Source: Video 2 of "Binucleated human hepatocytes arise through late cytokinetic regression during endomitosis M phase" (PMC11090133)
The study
The authors grow organoids from human fetal liver hepatocytes and film them live to compare different kinds of M phase, which they sort by the number of nuclei in the mother and daughter cells. They ask how cells with two nuclei arise.

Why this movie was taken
It is one of a pair of movies following single cells through M phase, to compare spindle and membrane behaviour between kinds of M phase. The organoid line (Hep-Org 2) carries endogenously tagged beta-tubulin-mNeonGreen (microtubules) and E-cadherin-tdTomato (cell membranes). No drug treatment is mentioned. Left panel: overlay, tubulin green and E-cadherin magenta. Middle: tubulin alone; right: E-cadherin alone, both in inverted gray (dark = more signal). Spinning disk microscopy, one frame every 5 min. The printed clock gives minutes relative to nuclear envelope breakdown (0), running from -40 to 160 min. No scale bar in the frames shown.

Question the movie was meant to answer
How do the microtubules and the cell membrane change, and when, as this cell enters, passes through and leaves M phase?

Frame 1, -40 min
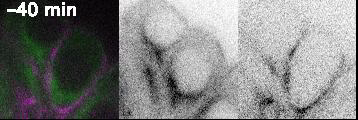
This is a human fetal hepatocyte in an organoid, an epithelial cell joined to its neighbours by E-cadherin, which links adjacent membranes and, through catenins, their actin. In interphase, microtubules fill the cytoplasm and organise transport and polarity. On entering M phase, cells normally dismantle this array and build a bipolar spindle. After anaphase, the midzone microtubules and signals to the cortex place an actomyosin furrow, and a midbody holds the daughters together until abscission. Hepatocytes can become binucleate when nuclear division is not followed by completed cytokinesis, so the informative pairing is the spindle's fate with that of the membrane between the two chromosome sets.

Here the cell is still before nuclear envelope breakdown, probably in G2. Its nucleus is intact, since it excludes tubulin as one large round area; only one nucleus lies in this plane, though a second out of focus cannot be ruled out. Tubulin is densest in the cytoplasm on the nucleus's inner side, toward the neighbours, and no spindle poles are distinguishable. E-cadherin cups the cell's sides and inner end, and separates it from the adjacent cell's nucleus, but is faint on the outer face, which borders tubulin-free space and so probably has no neighbour to bind.

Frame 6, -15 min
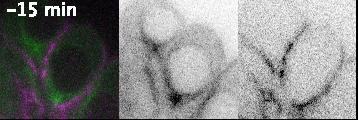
The cell is probably moving from G2 into prophase, gathering its microtubules from a broad interphase array toward a centrosome. The tubulin-rich crescent along the nucleus's inner side persists to about -20 min, then by -15 min has thinned, leaving one compact focus beside the nucleus at the cell's inner end. In other cells, rising mitotic kinase activity (CDK1, PLK1, Aurora A) makes centrosomes recruit more γ-tubulin and nucleate more microtubules while the long interphase ones become less stable; that would explain a focus growing as its surroundings thin. With only one focus visible, the two centrosomes may still be together, or the second may lie outside this plane. A shift in focal plane could exaggerate the change.

The nucleus still excludes tubulin, so its envelope is still a barrier. It stays slightly oval, while its area in this plane has grown by roughly an eighth since -40 min, as a nucleus swelling before mitosis would, though a section nearer its equator would look the same. E-cadherin still lines the sides and inner end, so the cell is preparing to divide while attached to its neighbours.

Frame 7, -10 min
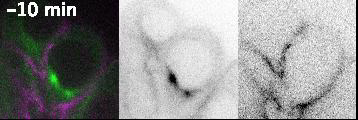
The cell is now in prophase with two microtubule-organising centres, separating its centrosomes while the nuclear envelope is still closed. The single tubulin focus of -15 min has given way to two, about half a nuclear diameter apart along the inner edge of the nucleus, on either side of the old position and joined by a tubulin-rich arc. That favours the earlier idea that the centrosomes were together, though a second one coming into focus remains possible. In other cells, Nek2 loosens the linker between centrosomes and the motor Eg5 slides antiparallel microtubules apart, while dynein on the envelope holds the centrosomes to it; both foci hugging the nucleus fits this.

The foci now far outshine the cytoplasm, consistent with stronger nucleation at the centrosomes, although rescaled contrast may account for some of the cytoplasmic fading. One focus is brighter, perhaps because it lies nearer the focal plane. The nucleus still excludes tubulin, and E-cadherin contacts are essentially unchanged, so spindle preparation is proceeding without visible loss of adhesion.

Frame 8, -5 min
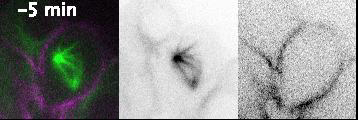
The cell has gone from prophase to building a spindle, and its microtubules now occupy space the nucleus held five minutes ago. The round tubulin-free area is gone. From the stronger pole, fibres fan into that region, and some bow across toward the weaker pole, outlining an asymmetric early spindle. The poles are about a third farther apart and have left the nuclear edge for the cell's interior. This looks like prometaphase with the envelope already open, letting microtubules search for kinetochores. Diffuse tubulin supports that: at -10 min its level stepped up at the nuclear edge, whereas now it falls smoothly outward from the spindle, with no step left where that edge was. The envelope is therefore probably at least leaky, slightly before the clock's breakdown mark at 0; with five minutes between frames and no envelope marker, the exact moment is uncertain.

The cytoplasmic array has faded further, probably as tubulin is redirected to the spindle, though contrast scaling contributes. E-cadherin now traces a smoother, rounder outline, including a faint outer face, so the cell may be rounding while keeping its junctions, or the focal plane has shifted slightly.

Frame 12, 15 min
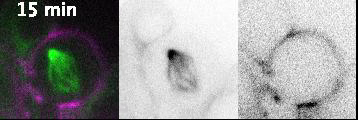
The cell has completed a bipolar spindle and rounded up, and is now probably in prometaphase, approaching metaphase. By 0 min both poles are strong and fibres bow between them through the former nuclear space, which fits an open envelope. From 5 min the pole nearer the inner, E-cadherin-rich contact becomes dim and broad while the other stays compact. It has probably tilted out of focus, though weaker nucleation or loose pole focusing is possible. The spindle keeps roughly the same oblique axis, with no sign of anaphase separation. Without a DNA marker, I can't tell whether chromosomes have aligned; unattached kinetochores would hold the cell here through the spindle checkpoint.

E-cadherin's outline goes from tapered to nearly circular by about 5 min. In other cells, RhoA-driven cortical actomyosin tension and osmotic pressure produce such rounding. By 15 min E-cadherin is concentrated in short patches, especially at the inner end, so adhesion probably persists at narrower contacts as the cell pulls into a sphere.

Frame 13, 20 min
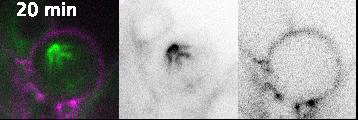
The cell is probably at the metaphase-anaphase transition, with its spindle reorganising within five minutes. The continuous fibre mesh of 15 min is gone. Short, thick, blunt-ended bundles now splay from the strong pole, which has shifted slightly toward the cortex, while tubulin between the poles is much weaker and only a faint patch marks the inner pole's region. The bundles look like kinetochore fibres, and their splaying with a depleted middle would fit early anaphase: once the checkpoint is satisfied, APC/C activates separase, cohesin is cut, and fibres shorten as chromatids move poleward. A spindle tilting so that this plane catches only one half would look similar, and the inner pole was already dim, so without a DNA marker or a matching second half-spindle I can't confirm separation.

The cell remains round, with no furrow. E-cadherin at the inner contact has gone from a flat bar to two puncta, suggesting that adhesion is being remodelled into smaller clusters under cortical tension, or a slight change of plane.

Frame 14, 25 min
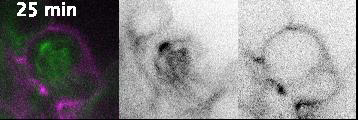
The cell has probably gone through anaphase and begun cytokinesis, about five minutes after its spindle reorganised. E-cadherin no longer traces a circle: the cell has lengthened roughly along the spindle's axis into a large rounded lobe and a smaller inner one, and a faint membrane line bends inward between them from the outer side. This looks like a furrow, which favours the anaphase reading at 20 min over a tilted spindle alone, although a tilted cell or overlapping neighbour could mimic part of it.

The thick bundles are gone. The visible pole is now a compact cap nearer the cortex, with a diffuse, mottled tubulin mass beside it, perhaps disassembling kinetochore fibres and new astral or midzone microtubules; stronger display contrast exaggerates the mass. In other cells, the midzone recruits centralspindlin and Ect2 to activate RhoA at the equator. No matching second half-spindle or midbody is visible, so completed separation remains unproven. Strong E-cadherin patches persist at the inner contact, so adhesion continues during furrowing.

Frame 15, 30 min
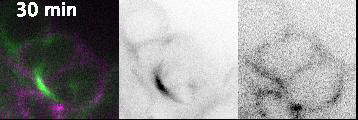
The cell is in late cytokinesis, with a furrow that has closed from the outer side and gathered the central spindle against the inner contact. E-cadherin now lines a partition between two lobes of more similar size, running from the outer side almost to the inner face. At its inner end, a thick, curved tubulin bundle passes from one lobe into the other. This is probably the antiparallel midzone being compacted into a midbody; in other cells, PRC1 and KIF4A bundle these microtubules while an actomyosin ring squeezes them together. The bundle lies along the inner membrane, not at the cell's centre, so ingression looks one-sided, as in many epithelia, where it leaves the midbody near the apical surface; polarity is unmarked here.

Each lobe holds a faint tubulin focus, probably a separated pole, which strengthens the anaphase reading. The mottled mass has gone, though display scaling to the bright bundle hides weak microtubules. Inner E-cadherin persists, so the daughters stay attached to neighbours. Abscission is not shown, and furrow regression remains possible.

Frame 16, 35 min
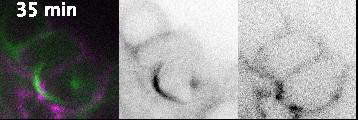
The two lobes are still joined by their midzone microtubules, which are being drawn into a thinner, longer and more curved bundle. It is densest where the partition meets the inner contact and tapers into both lobes, bending toward the outer side. This fits continued compaction by the closing furrow, with the bundle's arms probably curving around chromosome sets or re-forming nuclei, though neither is labelled. No compact midbody is visible yet, so abscission is still ahead.

E-cadherin now forms a strong patch beside the bundle's densest part, next to the older inner punctum. Adhesion may be reinforced where the bridge meets the neighbours, or existing junctions may be gathered there by the ring's pull. The partition persists, with no regression.

The tubulin focus in one lobe is clearer, probably a centrosome rebuilding an interphase array, or coming into focus. The other lobe's focus is no longer distinct, leaving a diffuse band near its edge.

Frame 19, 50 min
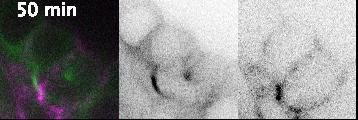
The daughters are moving from furrowing toward interphase, stripping back their bridge while rebuilding their own microtubule arrays. The midzone bundle keeps its dense core, but its arms fade: they still reach well into both lobes at 45 min, and by 50 min a short core remains with faint tails. This is probably midbody maturation, with PRC1-bundled overlaps staying stable as flanking microtubules depolymerise. The bundle is unbroken, so abscission isn't shown.

In the lobe with the clear tubulin focus, the focus sharpens, gains a fuzzy halo and drifts modestly toward the partition, consistent with a centrosome nucleating an interphase aster. Between focus and bridge arm this lobe has a shallow tubulin-poor patch, where its chromosome set would be expected. The outer lobe clears tubulin from a larger, deeper round area between 40 and 50 min, probably a nucleus re-forming and excluding tubulin again.

E-cadherin still lines the partition and condenses into its strongest patch beside the bundle by 50 min, while other contacts dim or stay weak. The junction is probably being reinforced where the bridge meets the neighbours. There is no sign of furrow regression, but while the bridge is uncut both outcomes remain open: two daughters, or one binucleate cell.

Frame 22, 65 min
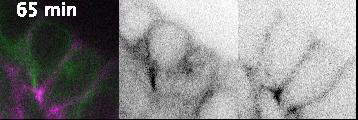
The daughters are returning to interphase while their bridge is taken apart unevenly. The bundle's arm into the daughter with the tubulin focus thins at 55 min and is essentially gone by 60. The remaining core straightens and, by 65 min, tapers to an end at the E-cadherin patch, still continuous with the other daughter's cytoplasm. In other cells, bridge microtubules are often severed on one side of the midbody first, with spastin and ESCRT-III cutting microtubules and membrane. That may be starting here, but the lost arm could have left the focal plane, and membrane scission isn't resolved.

The outer daughter now shows a clear round tubulin-excluding area with a tubulin rim, probably a re-formed nucleus. Its sister's focus becomes star-like at 55 min, then broadens, as expected if the centrosome sheds mitotic material and microtubules spread, or if it drifts out of focus.

E-cadherin's bar becomes a branched vertex joining a straighter partition to neighbouring contacts, so the new junction is probably being integrated into the epithelium, with no regression.

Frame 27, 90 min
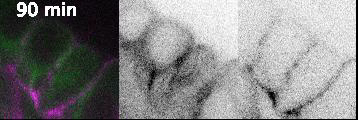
The daughters are settling into interphase, but by 90 min their partition has begun to part from the inner junction beside the bridge. E-cadherin runs unbroken from that junction toward the outer face at 85 min; five minutes later its innermost stretch is nearly lost, while the rest of the line and the outer notch remain. This could be local junction remodelling, a tilt out of focus, or membrane starting to withdraw; one frame cannot decide. The branched vertex narrows into an elongated patch as the partition leaves it, and the sister's far-side contact strengthens.

The sister's tubulin focus breaks up by 70 min. A curved band lies beside the partition at 75 min, and by 85-90 min dense tubulin runs along that membrane, with a second diffuse patch deeper in the cell. Microtubules are probably being released from the centrosome or nucleated elsewhere, as epithelial cells often do when building non-centrosomal arrays, although a shift in focal plane could contribute.

The bridge core keeps its rod shape and length, but its contrast against the cytoplasm drops by about a quarter between 75 and 85-90 min, consistent with slow loss of stable midzone microtubules or with cytoplasmic microtubules filling in around it. Abscission remains unresolved. The outer daughter's nucleus stays round and tubulin-free; the sister's is not clearly outlined.

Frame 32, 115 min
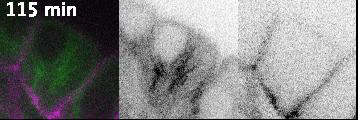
The furrow has regressed: the two lobes are probably merging into one cell, most likely binucleate, even though the partition had stood for about an hour. E-cadherin's partition first loses its inner stretch near the old bridge (95 min), then shortens toward the outer face (100), leaves a spot there (105) and is gone by 110. The outer notch flattens through the same frames into one smooth contour by 115 min, and tubulin crosses the former boundary. Loss of E-cadherin alone, or a focus shift, could erase the line, but would explain this directional sequence and shape change less well. The gap at 90 min was probably the start of regression.

In other cells, centralspindlin anchors the membrane at the bridge until abscission (PMC4395295); that anchorage may have failed here, since the loss starts beside the bridge. Cultured hepatocytes given TGFβ also become binucleate by furrow regression, with active RhoA displaced from the midbody (PMC5125678); nothing in this movie reports RhoA. The bridge rod tilts and broadens, mostly at its end nearest the nucleus, into a focus at 110 min, still with a thin tail toward the inner contact at 115, as a detached remnant or new organising centre might. Microtubule bundles now run beside the one clear nucleus, which narrows; the second remains unresolved.

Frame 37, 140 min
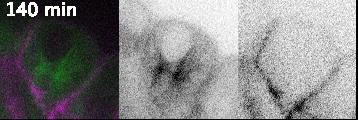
The cell remains a single compartment after furrow regression: E-cadherin forms no new partition over 25 minutes, and cytoplasmic tubulin stays continuous across the old boundary. A lasting loss makes a brief focus shift a weaker explanation and favours failed cytokinesis. Binucleation is still inferred, since only one tubulin-excluding nucleus is clear.

Microtubules are gathering near that nucleus. The long bundles seen at 115 min shorten into two dense patches by 125-130 min. One stays compact, while the broader one tightens by 140 min, and both send extensions along the nucleus's tapered inner edge. A merged cell should inherit a centrosome from each spindle pole, so these patches may be two organising centres building a shared interphase array. However, neither is marked as a centrosome, and one could include the old bridge remnant or bundles viewed obliquely.

E-cadherin persists along neighbouring cells, strongest near the inner corner, so the cell stays in the epithelium while its internal division is undone.

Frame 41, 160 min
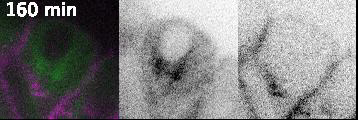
The cell ends the movie as one undivided compartment, probably a binucleate hepatocyte made by cytokinesis failure. No E-cadherin partition has returned in the 50 minutes since the furrow was lost, and tubulin stays continuous across the old boundary. That makes a passing focus shift still less likely, although the second nucleus never becomes clear in this plane.

The two tubulin patches persist and stay close together against the nucleus's inner side, linked by a band along its edge that is clearest at 155 min. Their persistence favours paired organising centres, perhaps the two inherited centrosomes, over a decaying bridge remnant, but without a centrosome marker this is a guess. The nucleus's tapered inner end becomes blunter, perhaps as the microtubules beside it rearrange.

E-cadherin stays on the neighbour contacts, but one inner patch broadens and looks split by 160 min while the stretch above it fades. This could be junction remodelling or a membrane tilting through the plane.

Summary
This human fetal hepatocyte divides while attached to its neighbours through E-cadherin, then appears to undo the division. Its interphase microtubules give way to one focus by -15 min and two by -10 min, probably separating centrosomes. By -5 min microtubules enter the nuclear region and diffuse tubulin is no longer excluded from it; a bipolar spindle stands by 0, as the cell rounds up. The spindle reorganises at 20 min, probably at anaphase onset. By 25 min the cell is furrowing. By 30 min E-cadherin lines a partition, and a dense midzone bundle bridges the lobes beside the inner contact. Between 35 and 65 min this bridge narrows and loses one arm, the outer lobe re-forms a tubulin-excluding nucleus (from about 40 to 55), and interphase microtubules return. The partition parts from the inner junction near the bridge at 90 min, is lost from there outward, and is gone by 110 min, as the notch between the lobes flattens. Microtubules then fill one shared compartment and gather into two patches beside the only clear nucleus, through 160 min. The likely result is a binucleate cell made by late cytokinesis failure.

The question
Partly answered. The order of changes is clear: microtubules reorganise before the marked breakdown (-10 and -5 min), a spindle fills a rounded cell (0 to 15), and furrowing begins at about 25 min with a midzone bridge by 30. Interphase microtubules rebuild as the bridge fades (50 to 90), and the partition regresses (90 to 110) without returning by 160. So the membrane between the lobes fails well after spindle disassembly. In the companion movie of a canonical M phase, the furrow comes later (about 65 min), but its bridge lasts a similar time (roughly 70 min) and its partition still stands 90 min after furrowing; here the partition begins to fail about 65 min after furrowing. That is one cell of each kind. Without a DNA marker, chromosome alignment and anaphase timing are inferred. The second lobe shows only a shallow tubulin-poor patch where a nucleus would be expected (about 35 to 60 min), and two nuclei are never seen together in the merged cell. A single plane cannot fully exclude a daughter that moved out of focus, and abscission is never resolved.

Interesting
First, the partition stands for about an hour and carries E-cadherin before it regresses, starting near the old bridge. In the canonical cell E-cadherin also gathers beside the bridge, so this junction does not by itself mark which divisions will hold; weak midbody anchorage could be the fault. I am moderately confident of the regression, not of its cause. Imaging anillin, RACGAP1, active RhoA and a membrane dye in 3D, or strengthening the anchorage, would test it.

Second, the furrow seems to close from the outer face and leave its bridge beside E-cadherin-rich contacts, whereas the canonical cell pinches from both visible sides. The bridge may be placed at an apical or canalicular site, whose tension could help or oppose closure. Confidence is moderate for position, low for polarity, and a different viewing angle could account for the contrast between the two cells. ZO-1 or MRP2 labelling and laser cuts at the junction would test this.

Third, two tubulin patches remain close together from about 125 to 160 min. They could be inherited centrosomes clustering in the merged cell: one arises where the sister's centrosomal array dispersed, but the other arises where the bridge rod lay, so it could include bridge remnant. In the canonical cell, a tubulin focus appears at each end of the bridge about 20 min after furrowing, so a centrosome beside the rod is also possible. Confidence is low. Following centrin and a midbody marker such as MKLP1, with labelled DNA, would distinguish these.

